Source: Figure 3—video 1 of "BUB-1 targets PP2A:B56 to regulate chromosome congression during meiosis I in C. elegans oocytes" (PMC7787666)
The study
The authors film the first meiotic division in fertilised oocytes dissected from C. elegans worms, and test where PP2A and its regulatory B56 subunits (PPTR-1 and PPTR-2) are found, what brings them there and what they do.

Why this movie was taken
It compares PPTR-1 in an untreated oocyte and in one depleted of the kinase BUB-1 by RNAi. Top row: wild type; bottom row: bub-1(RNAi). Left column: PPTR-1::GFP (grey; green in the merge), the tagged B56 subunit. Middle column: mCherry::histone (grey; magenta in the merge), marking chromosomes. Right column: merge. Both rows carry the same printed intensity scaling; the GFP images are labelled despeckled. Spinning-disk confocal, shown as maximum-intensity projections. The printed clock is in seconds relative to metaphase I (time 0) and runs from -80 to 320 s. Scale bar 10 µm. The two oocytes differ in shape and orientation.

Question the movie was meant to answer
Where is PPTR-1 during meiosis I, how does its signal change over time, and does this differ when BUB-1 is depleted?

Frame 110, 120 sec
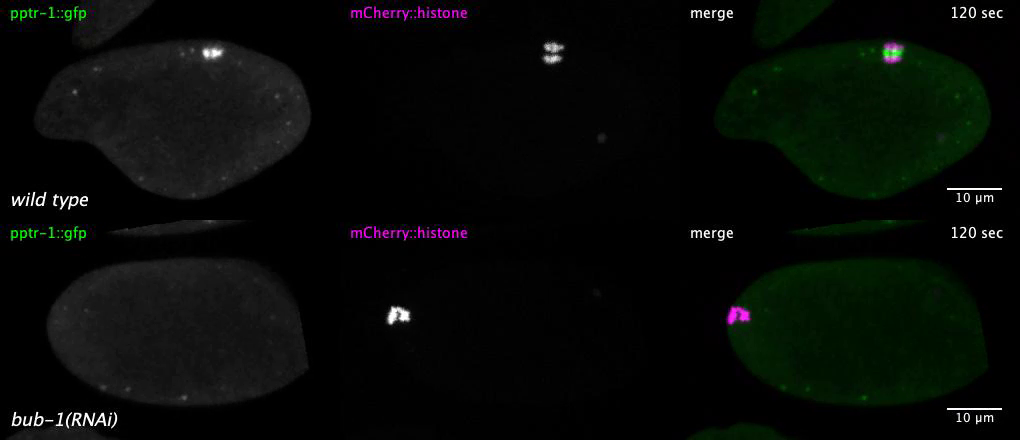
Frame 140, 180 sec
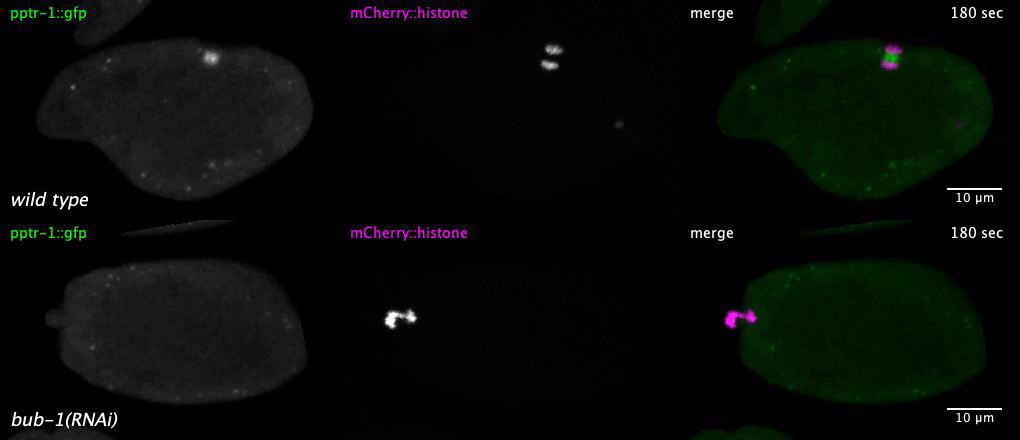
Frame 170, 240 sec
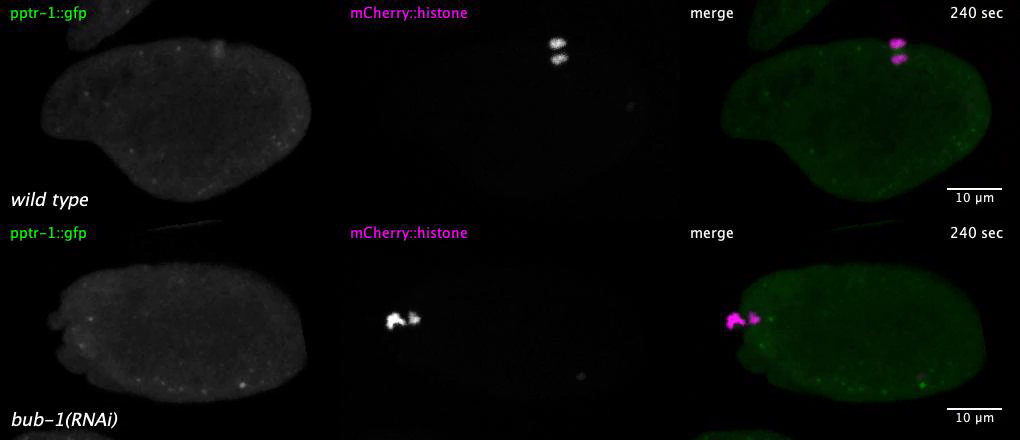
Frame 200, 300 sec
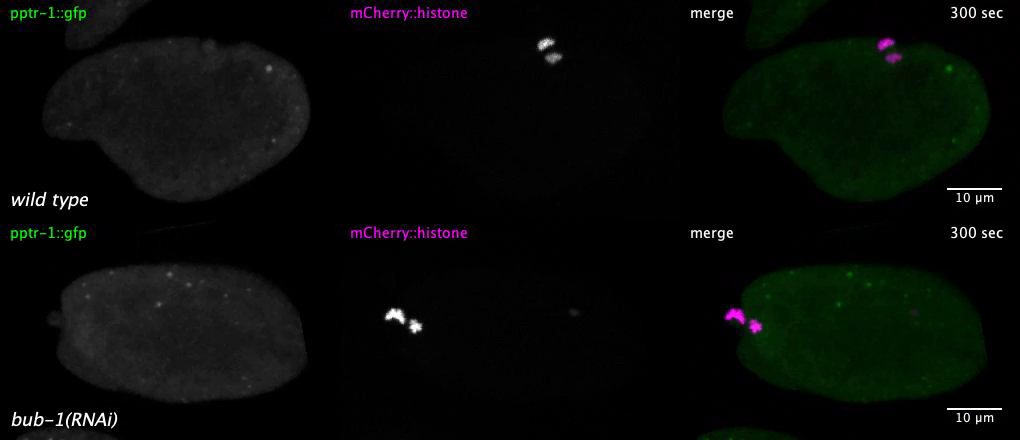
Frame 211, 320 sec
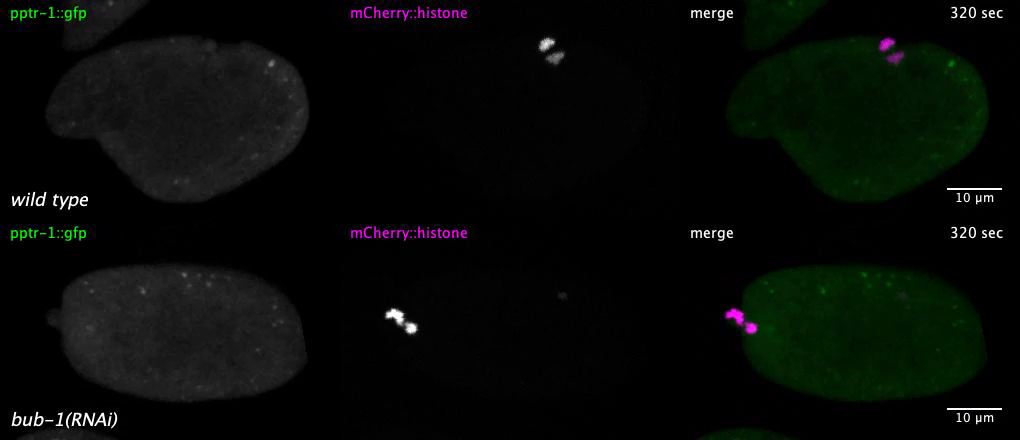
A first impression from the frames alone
The polar body bud appears about 100 s earlier on the clock without BUB-1, and with no visible inward dip first. Frames: the bub-1(RNAi) cortex already bulges at 140 s and forms an obvious bud at 160 s. The wild-type cortex dips over the spindle near 180 s, bulges only at about 240 s and has a round bud by 300 s. The depleted bud is prominent at first and looks smaller by 300–320 s. Inference: loss of BUB-1 or PPTR-1 may release actomyosin contraction or membrane outpocketing too early, so that cytokinesis starts before segregation is complete. Alternatives: the spindle lies at the tip of the depleted oocyte, where curvature differs, or metaphase was assigned late in that oocyte because its chromosomes never form clear rows, which would shift its clock.

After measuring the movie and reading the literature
Earlier polar-body bud without BUB-1 is not general
In this one pair of worm eggs, the egg depleted of the kinase BUB-1 bulges out its polar body 80-100 seconds sooner than the normal egg, but across the paper's four such pairs the depleted egg is earlier in only two, equal in one and later in one, and normal eggs themselves vary by about 100 seconds.

The decisive test, bud onset in many eggs aligned on an event independent of chromosome shape, cannot be run on these movies. What follows concerns five normal and four BUB-1-depleted eggs.

When a worm egg divides meiotically, the cortex over the spindle contracts and one chromosome set is pushed out in a small bud. In the main pair the reported difference is there: the depleted egg rises 0.7 µm at 140 s and 2.1 µm at 180 s, while the normal egg sinks 0.6 µm at 180 s and rises only at 220-240 s, never above 0.4 µm (seen). The dip is itself an ingression, so first cortical responses differ by 0-40 s. The late shrinkage is not sustained.

The general claim fails. The depleted egg buds earlier in 2 of 4 pairs, in the same frame in 1, and later in 1 with a noisy baseline. Normal onsets (140, 150, 200, 240 s, and one below threshold) overlap depleted ones (140, 150, 200, 220 s). A dip before budding is seen in 1 of 5 normal eggs, a misshapen one with its spindle on a broad side; it also occurs in 2 of 3 BUB-1 point-mutant eggs and weakly in one depleted egg. Loss of phosphatase recruitment is a poor cause: the egg whose BUB-1 cannot bind B56 properly buds in the same frame as its control, but this is one egg, and complete B56 loss is untested.

Some measurements go the other way. The PAA-1 pair shows a 40-80 s advance, and there and in the main pair the bud forms at smaller chromosome spread than in the normal egg, as premature budding would predict; the other two pairs show the reverse. Depleted buds are also taller in three of four pairs. A modest real advance therefore remains possible.

The clock may contribute. In the PP1 pair, peripheral rods vanish about 30 s earlier in the depleted egg, and aligned on them its bud is not early. But this is one pair, and if the rods are linear elements, BUB-1 is part of them.

A broader effect is plain in the main pair: the depleted egg furrows and blebs over its front half while the normal outline stays smoother. Quiogue et al. 2023 already report this: bub-1 RNAi eggs furrow too deeply yet usually extrude a polar body. In the source paper's text and figures that I checked, extrusion is only success or failure. I conclude that variation between eggs most likely explains the timing, with spindle site and clock error as untested contributors.

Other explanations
Tests needed first: bud onset in many oocytes aligned on an event independent of chromosomes, with cortical myosin or a membrane marker, and spindle site matched. None can be run on these movies.
1. Clock shift or faster anaphase in bub-1(RNAi): contributor, about 30%. Time zero is the frame before visible separation, hard to call in unaligned chromosomes. For: in the GSP-2 pair, peripheral bright rods fall to half their peak at ~120 s in wild type and ~90 s in the depleted oocyte; bud follows by about 80 versus 130 s. Limits: 1 pair, noisy bud baseline, rods only inferred to be linear elements, and linear elements contain BUB-1, so the landmark may not be independent. Against: chromosome spread in the main pair rises together to 140 s.
2. Spindle site and curvature: likely contributor to the dip and to bud visibility, about 60%; untested because site was not matched.
3. BUB-1 loss truly advances contraction: about 15%. For: points (a)-(c) above and published excess ingression. Against: 2 of 4 pairs, complete overlap with wild type.
4. Loss of PPTR-1/PP2A recruitment as the cause: about 4%. Against: L282A,V285A oocyte buds at 140 s, same frame as its wild type, and the double mutant at 200 s; 1 oocyte each. Full B56 loss untested.
5. Display or registration artefact: unlikely for bud shape; StackReg and maximum projection affect absolute position, hence the local measure. GSP-2 glare from chromosomes may distort that movie's bud curve.
Rivals 1 and 2 can coexist with the main explanation, so the figures do not sum to 100%.

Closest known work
Nearest: PMC10569601 (Quiogue et al. 2023, opened, section read at length). BUB-1, KNL-1 and CLS-2 limit membrane ingression during meiosis I polar body extrusion; bub-1 RNAi gives abnormally deep and more numerous furrows around the oocyte, with polar bodies extruded in over 80%. Same: furrowing round the depleted oocyte after anaphase begins, bud still formed. Differs: it normalises anaphase B time and excludes spindle-associated furrows, and the parts I read give no bud onset. Left as new: only a possible advance in onset, which is unproven here.
PMC7571700 (Schlientz and Bowerman 2020, passages only): CLS-2 and cortical ingression, bleb-like outpocketing; no bub-1 passage returned.
PMC10156168 (Taylor et al. 2023, passages only): extrusion success in bub-1 and PLK-1 recruitment mutants; no timing in passages read.
PMC13245919 (J Cell Sci 2026, passages only): linear elements and anaphase exocytosis.
PMC10005782: not opened, listing only.

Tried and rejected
Whole-outline protrusion by morphological opening: too noisy in the PPTR-2 movie, replaced by the local profile. Whole-outline frame-to-frame change: useful in the main and PAA-1 pairs (both favour an earlier depleted oocyte), swamped by noise in PPTR-2 bub-1. Chromosome spread as a clock: not independent, since the bud carries one set outward, and it points in opposite directions in different pairs. The claim that only the main wild type dips holds only before budding: the GSP-2 wild type also falls to -0.5 µm at 320 s, after its first rise, possibly from chromosome glare. First wild-type crop missed the cortex, redone. Searches on BUB-1 and accelerated anaphase gave only general checkpoint papers. Fig 2 video 4 stops at 120 s.

